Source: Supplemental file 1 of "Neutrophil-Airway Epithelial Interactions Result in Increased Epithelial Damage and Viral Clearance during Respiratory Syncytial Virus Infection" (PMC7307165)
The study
The authors grow primary nasal epithelial cells from healthy adult donors at an air-liquid interface until ciliated, infect them apically with GFP-tagged RSV A2 or mock infect them for 24 or 72 h, then add human blood neutrophils to the apical side for 1 or 4 h. They examine the epithelium, its cilia, the virus and the neutrophils.

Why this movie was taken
It is one of eight slow-motion videos (files 1 to 8) of ciliary beating, covering RSV infection and neutrophil exposure. The caption gives only the file number and the frames have no labels, so it is unsure whether this culture is mock or RSV infected, for how long, and whether neutrophils were added. Transmitted-light greyscale view from an inverted microscope, single panel, no fluorescent marker. The methods give a 20× objective, 198 frames per second and 37°C; the playback slowing and scale of this file are not stated.

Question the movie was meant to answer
Where in the field are cilia moving, and how do they beat in this culture?

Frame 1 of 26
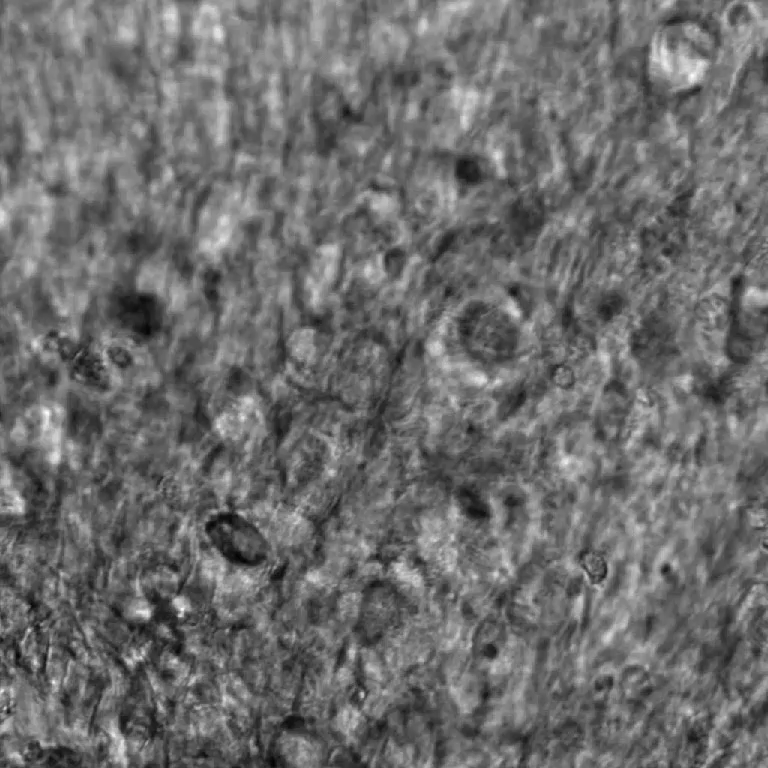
This is a sheet of human nasal epithelium grown at an air-liquid interface, viewed through its depth in transmitted light. In such cultures, basal cells anchor a layer of secretory cells, which release mucus, and multiciliated cells, each carrying a couple of hundred motile cilia. Dynein motors burn ATP to slide the microtubule doublets of each axoneme, bending the cilium through a fast effective stroke and a slower recovery stroke, typically around 10 times a second at 37°C. Neighbouring cilia couple through the fluid, so that together they move mucus and trapped virus along. RSV infects mainly the ciliated cells, and recruited neutrophils may add damage, so the movie asks where cilia still move and how they beat.

A single frame cannot show beating, but the apical surface looks densely ciliated: fine, roughly parallel streaks cover much of the sheet, as expected of cilia leaning together, with local orientation varying between regions. Where the texture is coarser and tangled, cilia may be sparser, matted with mucus or out of focus. Scattered round and oval bodies, some sharply outlined, are probably rounded or shed epithelial cells, goblet cells or debris; neutrophils are possible, but without a marker neither they nor infection can be identified.

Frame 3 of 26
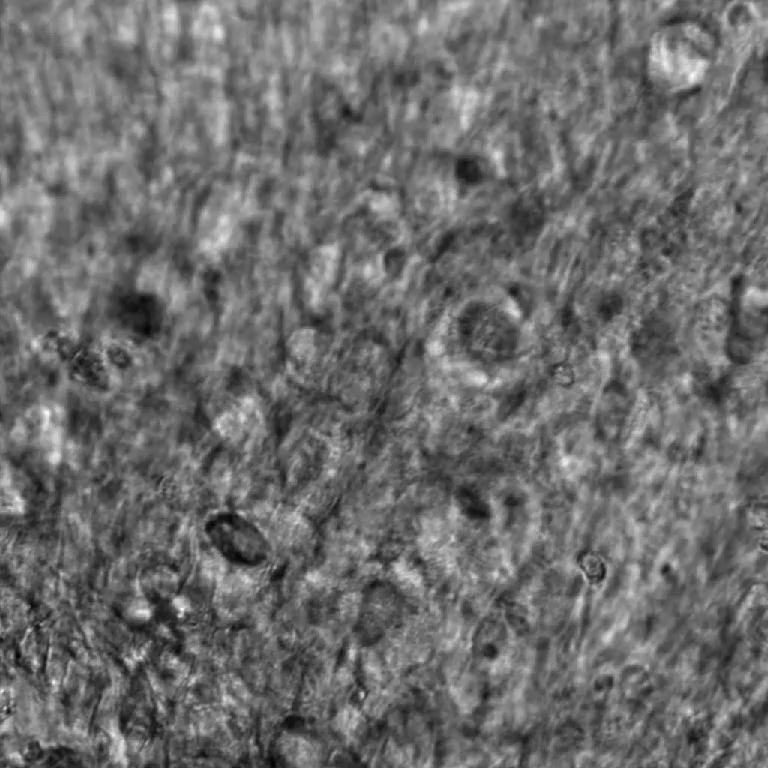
Ciliary beating is probably what drives the local changes now visible, because the texture shifts within many small patches, together about a third of the field, while the rest holds still. Beside the small, sharply outlined body, on its side facing the tangled area, a rounded contour gives way to a fan of short dark streaks, as if one cell's ciliary tuft swung into a new position. That small body is displaced toward the fan by somewhat less than a tenth of its width, so cilia, strands or moving fluid may be tugging it. A second small body, beside the large round cell, bobs slightly too, and banding at the edge of the view rearranges.

The outlines of the large round cell and the dark oval body do not move, so bulk drift or flow does not explain the patches. If these are consecutive 198-per-second frames, only about 10 ms has passed, a small part of a typical beat. Quiet areas therefore cannot yet be called immotile, and neither beat rate nor stroke direction can be read.

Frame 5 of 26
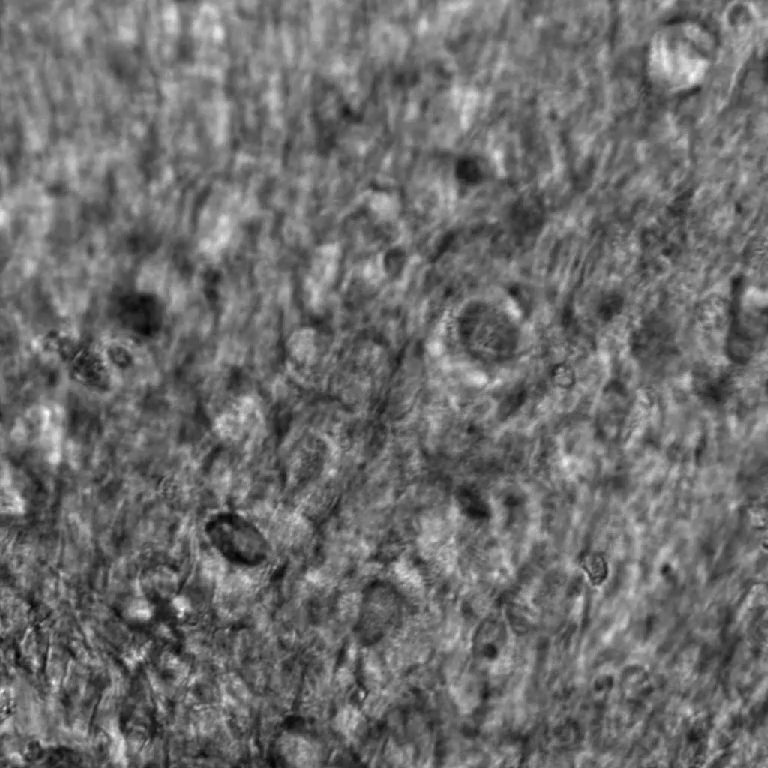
The ciliary tuft beside the small, sharply outlined body now swings back out, so a first full cycle has been seen. Its compact fan of dark streaks loosens step by step and spreads toward that body into the broad rounded patch it formed at the start of the movie, having been folded only between. Many cilia on one cell bending together and back, as dyneins slide their doublets in near synchrony, would give such a change; a strand or membrane fold pulled one way would not have returned.

The body shifts away from the fan by less than a tenth of its width, and its outline becomes more angular. It is probably tethered and being pushed or tugged rather than crawling, since neutrophil migration is far too slow for this interval if the frames are consecutive.

The large round cell and the dark oval body keep their places. Motion remains patchy but widespread, with changes in about three tenths of the field at each frame step. The open, folded, open sequence spans four frames; which half is the effective stroke cannot be told.

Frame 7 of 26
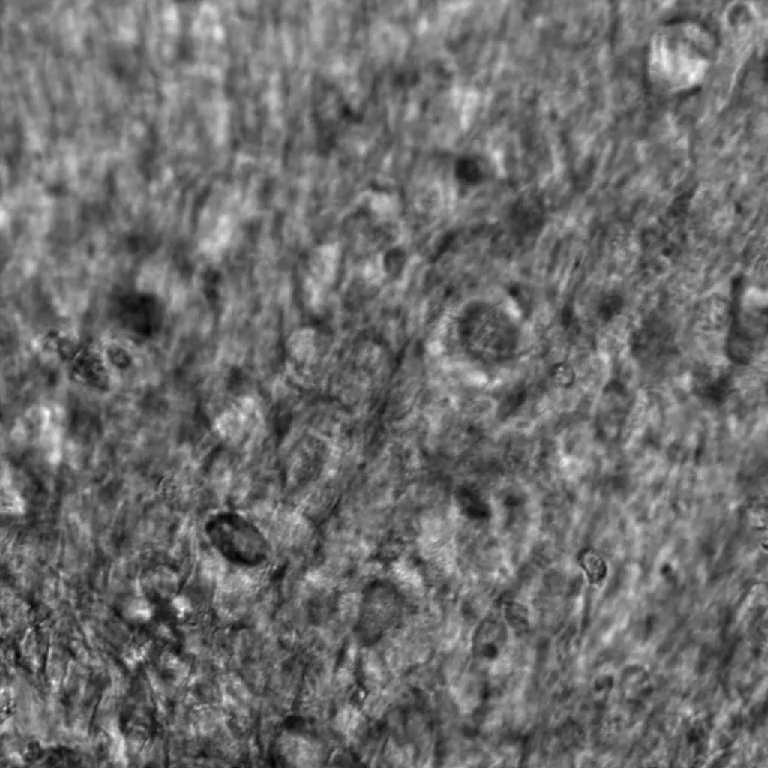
The ciliary tuft beside the small, sharply outlined body folds again. The broad rounded patch of streaks it had opened toward that body contracts back into a compact dark fan against the neighbouring oval cell, much like its shape at the previous folding. A second fold after a full cycle fits cilia bending and recovering repeatedly. Which half is the effective stroke cannot be told.

The small body swings slightly back toward the tuft and becomes a tilted oval, while the streak below it stays attached. This supports a tethered body rocked by cilia or the fluid they move, rather than one carried away.

Foldings and openings both repeat after about four frames. At 198 per second that would mean roughly 50 beats a second, far above the 13 to 15 measured in comparable nasal cultures (PMC7406857). The file therefore probably skips recorded frames, so my millisecond estimates are unsafe. The large round cell and the dark oval body stay put.

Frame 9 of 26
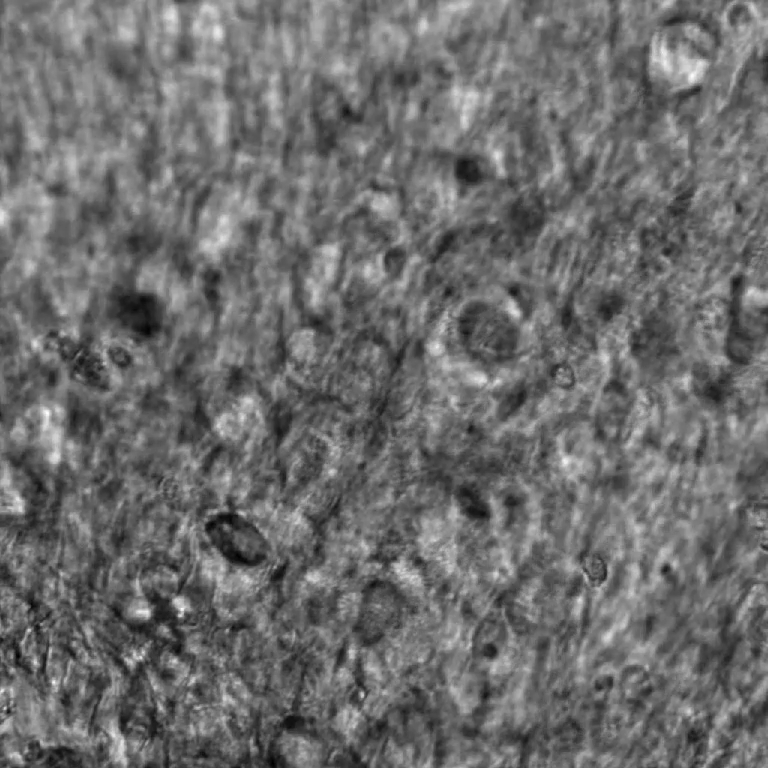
The ciliary tuft beside the small, sharply outlined body is swinging out again. Its compact dark fan loosens and spreads toward that body, restoring the broad rounded patch seen two notes ago. This is the second repeat of the motion, as expected if dynein-driven bending keeps alternating between effective and recovery strokes.

The small body swings away from the tuft and partly back while the fan opens, which strengthens the idea that it is tethered and rocked. The second small body, beside the large round cell, jumps aside by a small fraction of its width and returns, so it is rocked as well.

The tuft is not alone. Many patches, together about two fifths of the field, have changed by now, and most of them look more alike four frames apart than two frames apart, so rhythmic beating is probably widespread. If the true rate is near 13 to 15 beats a second, as in comparable nasal cultures (PMC7406857), the file keeps about one recorded frame in three or four, but sampling this sparse could also hide faster beating. The rest of the streaked sheet shows no clear swing.

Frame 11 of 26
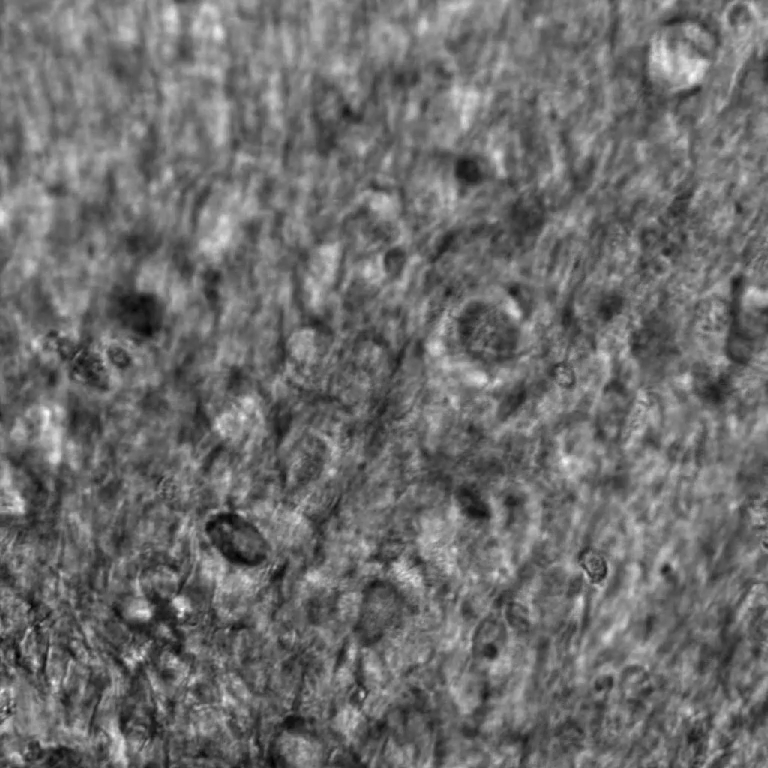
The ciliary tuft beside the small, sharply outlined body closes again, as alternating dynein activity would bend its cilia back after the outward swing. Its broad rounded patch of streaks draws back into a compact dark fan against the neighbouring oval cell, the position it held two notes ago. The tuft has now folded three times with openings between, so the alternation looks rhythmic, still at about four frames per cycle.

The small body takes on a tilted oval shape and shifts slightly away from the tuft, with the streak below still attached, which again fits a tethered body rocked by cilia. The second small body, beside the large round cell, also tilts slightly and its outline thins; it keeps jiggling, probably driven by a separate beating patch. Banding at the edge of the view shifts too, but its source is unclear.

The large round cell and dark oval body stay put, so the cilia are rocking loose material locally without visibly transporting it.

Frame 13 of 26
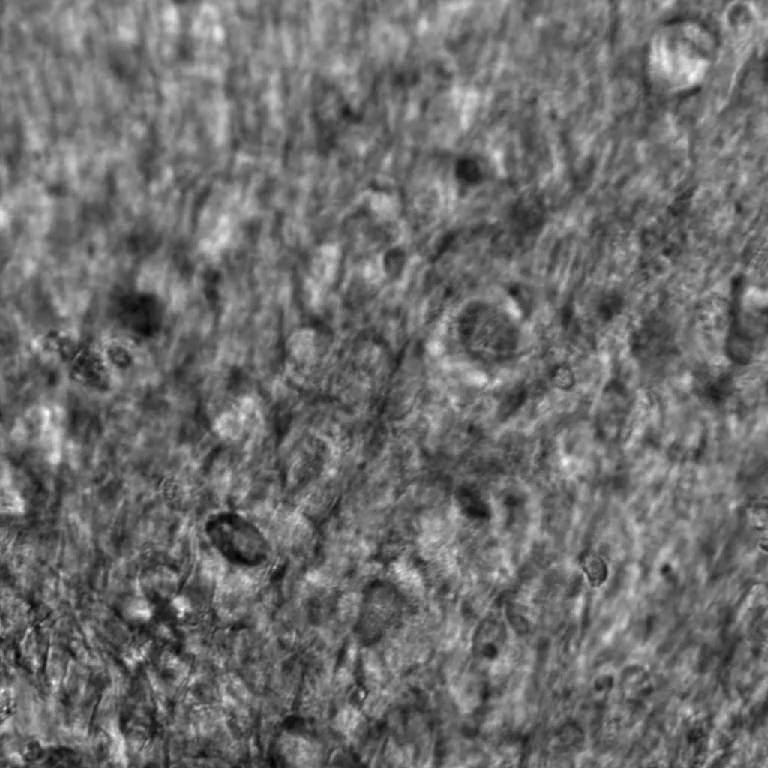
The ciliary tuft beside the small, sharply outlined body goes through most of a swing here, opening from its compact fan to the broad rounded patch and then folding partway back, with a few splayed dark streaks against the oval cell. A strict four-frame rhythm would have it fully open now, so my cycle length was slightly too long; a steady beat a little under four frames would do this, though the true rate stays unknown. The small body swings toward the tuft as it opens and then back, opposite to the first openings, so tuft and body are not locked together.

A second tuft probably beats between the large round cell and the edge of the view. Its faint parallel dark streaks darken and draw together into a cup-shaped contour, much like the one there five frames ago, so these cilia too go out and return, more slowly than the first tuft. Both small bodies change outline without leaving, as expected if tethered and rocked by cilia. The dark oval body and most of the tangled area stay still, and a grainy body cut off by the edge of the view is jostled.

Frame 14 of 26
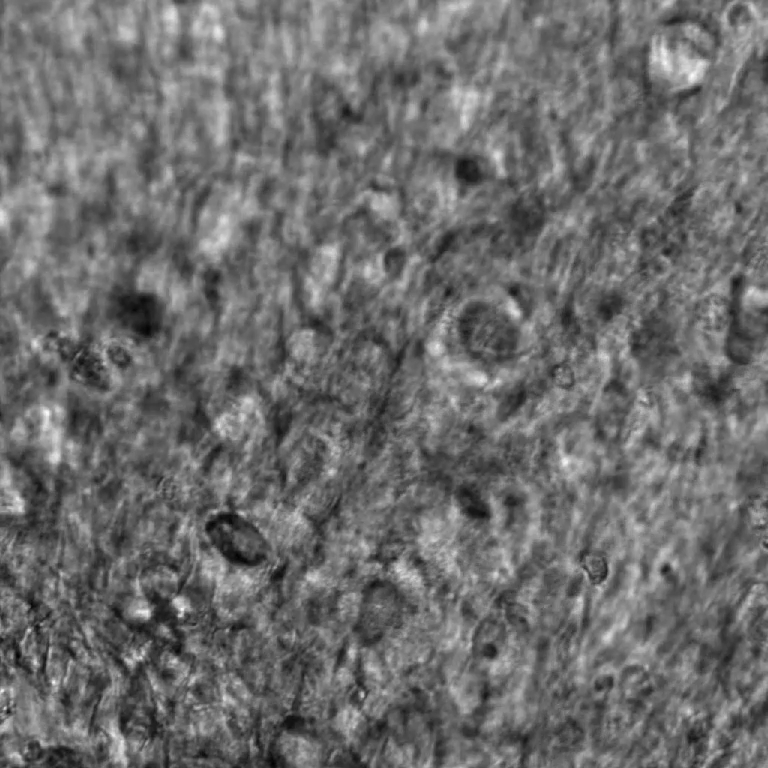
The ciliary tuft beside the small, sharply outlined body completes its closing swing, as its cilia bend back together. The splayed streaks left against the oval cell gather into a denser, more compact fan, and the body shifts slightly away from it and becomes more angular. That outline and direction previously went with the open fan, so the body does not follow this tuft strictly; other cilia or local flow probably rock it too.

The second tuft, between the large round cell and the edge of the view, starts to loosen from its cup-shaped contour into separate streaks, as it did after the same contour five frames earlier. It therefore probably alternates at a rate of its own.

The shifting bands at the edge of the view belong to a grainy body cut off by that edge, whose contours rearrange without it leaving. It is probably a loose cell or debris jostled by cilia outside the view. The dark oval body stays still, so the beating moves material only locally.

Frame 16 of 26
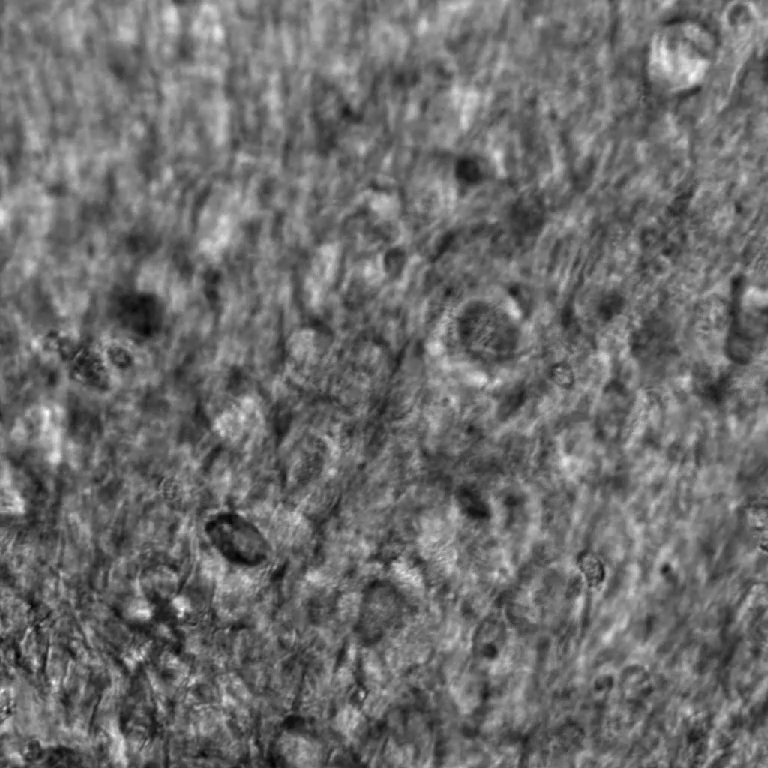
The ciliary tuft beside the small, sharply outlined body swings out again, as its cilia bend together. The compact fan against the oval cell loosens and then spreads into the broad rounded patch seen at earlier openings. This opening comes about four frames after the last, fitting a three-to-four-frame repeat, although sparse sampling still hides the true beat rate.

The small body moves toward the tuft and becomes a tilted oval, as at the last opening, whereas the first openings carried it away. That weakens my early idea that this tuft pushes it directly. It is probably rocked by several cilia or by the flow they make, and the streak still attached beneath it keeps the tether plausible.

Between the large round cell and the edge of the view, the second tuft's short dark streaks fade, as they last did five frames ago, probably as cilia there change angle or leave focus. The second small body tilts slightly and the grainy edge body is jostled, but neither leaves. The dark oval body stays still, so many patches beat without visible transport.

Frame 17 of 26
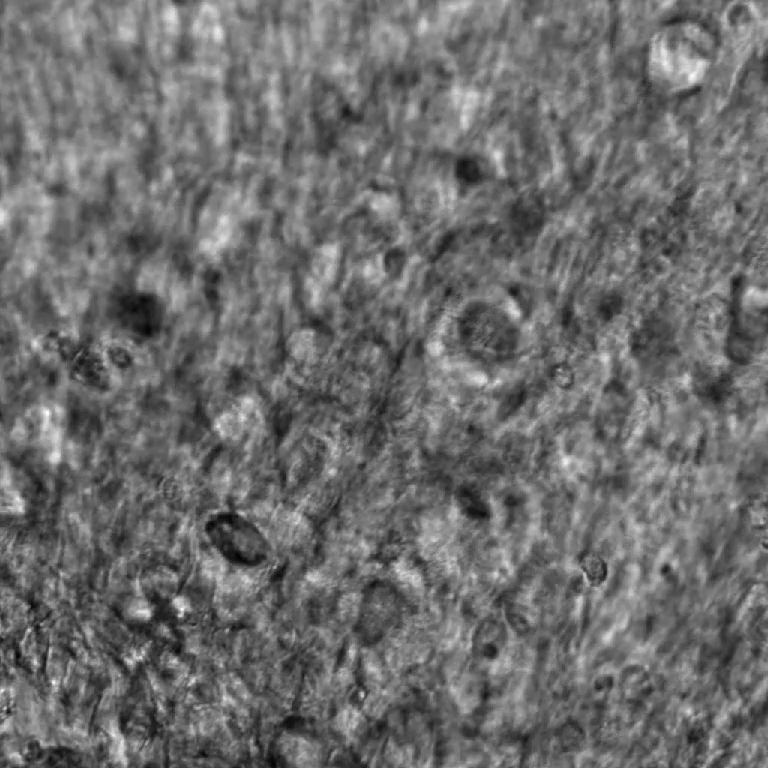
The ciliary tuft beside the small, sharply outlined body folds back, as dynein-driven bending in its cilia reverses. The broad rounded patch of streaks is already a compact dark fan against the oval cell, so this closing fits within one frame, whereas the opening before it took about two. A quicker closing might be the effective stroke, but sparse sampling could create that asymmetry, so stroke direction stays open.

The small body moves slightly away from the tuft and turns more angular as the fan closes, the pairing seen at the last closing and opposite to the earliest cycles. The body and tuft have probably drifted out of step, which fits rocking by several cilia or local flow. The streak beneath it stays attached.

Between the large round cell and the edge of the view, a short dark streak sharpens again after the fading there, supporting cilia that swing out and return. The grainy edge body is nudged without leaving, so motion remains local.

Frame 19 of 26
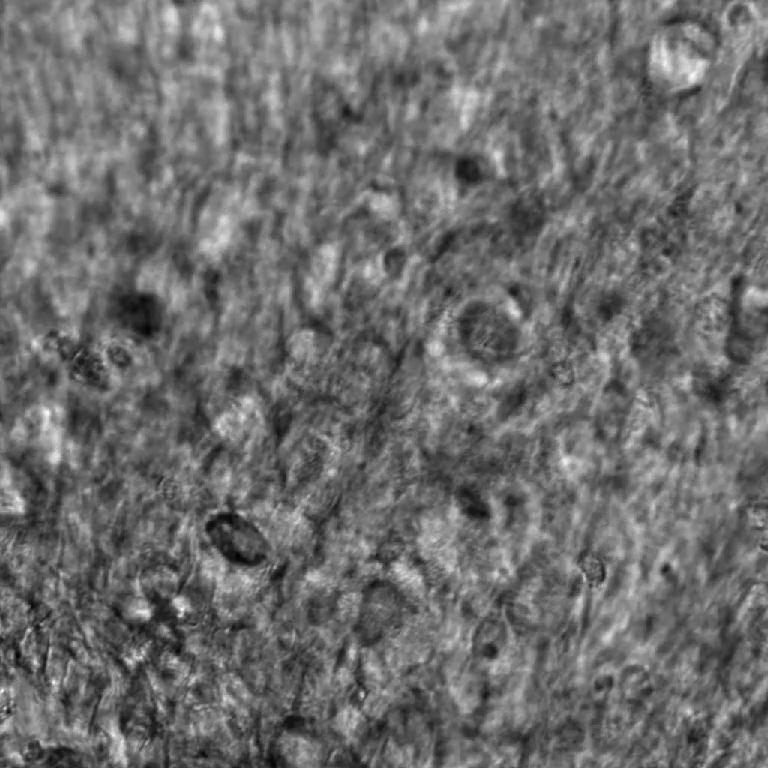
The ciliary tuft beside the small, sharply outlined body pauses or moves little in its folded position, then swings out again as its cilia bend together. Its dark fan stays compact at first, then spreads into the broad rounded patch within a single frame, three frames after the last full opening. That weakens my earlier hint that closing is faster than opening; uneven sampling of a quick beat could explain both.

The second tuft, between the large round cell and the edge of the view, keeps its main dark streak strong throughout this interval. It last faded three frames ago, and its earlier fadings were five frames apart, so it beats more slowly than the first tuft and the two are not in step.

The small body first swings away and then toward the opening fan, as in the last two cycles, with its streak still attached. The second small body loses contrast without leaving, perhaps by turning or leaving focus, and the dark oval body stays still, so the cilia still rock material locally without visible transport.

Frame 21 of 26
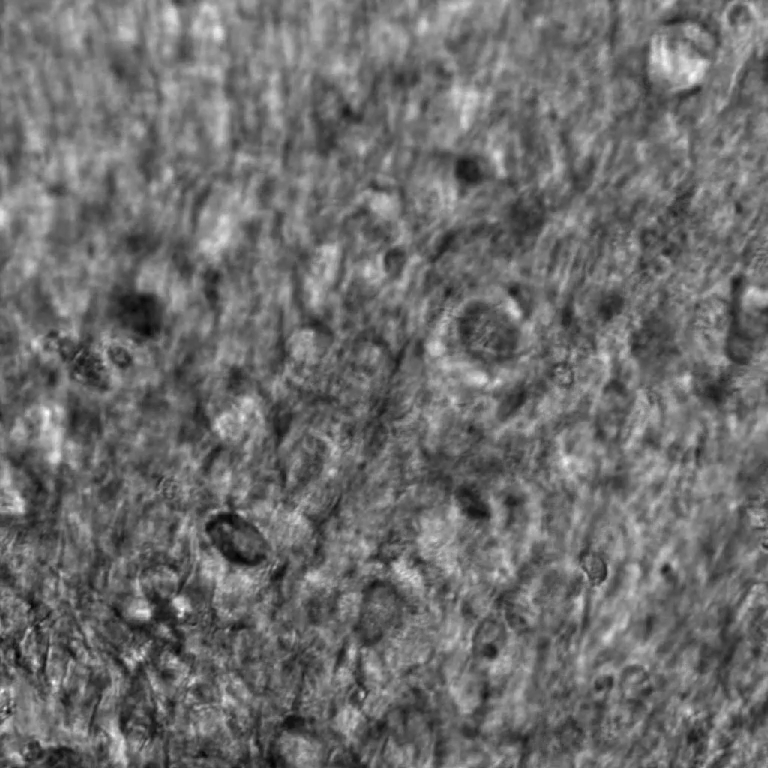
The ciliary tuft beside the small, sharply outlined body folds back as its cilia reverse their bend. The broad rounded patch of streaks loses its outline first, then gathers into a compact dark fan against the oval cell, so this closing takes about two frames after an opening of one. That is the opposite of the asymmetry at the last closing, which suggests that the apparent fast and slow phases come from where sparse samples fall in the beat. Effective and recovery strokes still cannot be told apart.

The second tuft, between the large round cell and the edge of the view, fades and then sharpens again within this interval. Its main dark streak is faint four frames after the last fading and strong one frame later, so its return is clear and its repeat is between four and five frames.

The small body becomes a smoother tilted oval and swings away from the folding tuft, the pairing of the last few cycles, while its attached streak tilts with it. The grainy edge body is jostled without leaving and the dark oval body stays still, so no transport is visible.

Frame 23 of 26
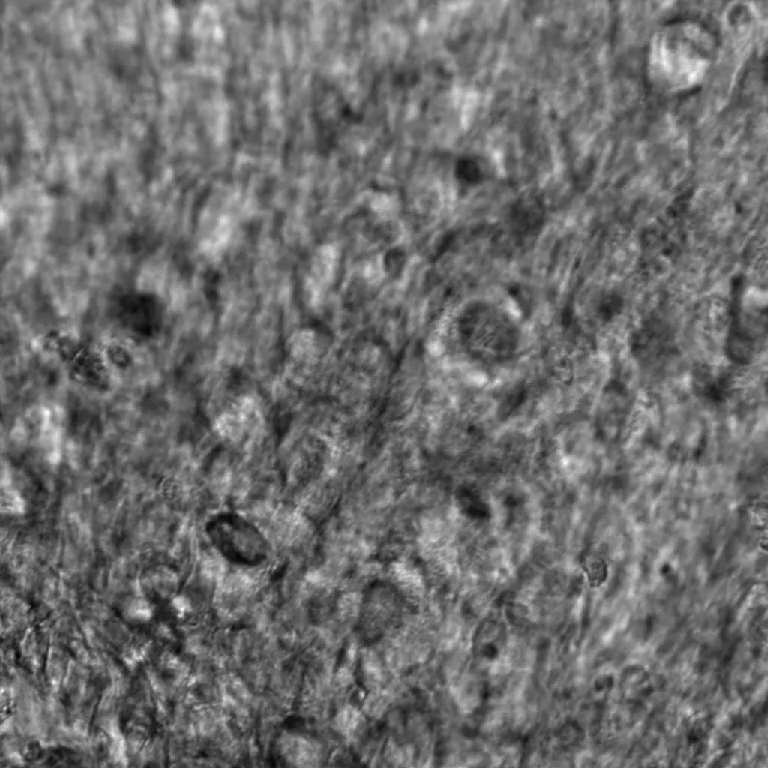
The ciliary tuft beside the small, sharply outlined body swings out again as its cilia bend together. Its compact dark fan loosens first, then spreads into the broad rounded patch beside the oval cell, four frames after the last full opening. This keeps the three-to-four-frame repeat, though sparse sampling still hides the true beat rate.

The small body barely shifts and turns more angular as the fan opens, unlike the last few cycles. Its phase relative to the tuft therefore wanders, which fits rocking by several cilia or local flow. The streak beneath it tilts but stays attached.

The second small body loses more contrast and its outline breaks up. It has looked different from its earlier round shape since the last opening, so besides jiggling it has probably turned, or moved slightly out of focus. The second tuft's dark streaks stay strong and again form the cup-shaped contour, as expected midway between its fadings, so it is not in step with the first tuft. The grainy edge body changes outline in place and the dark oval body stays still, so no transport is visible.

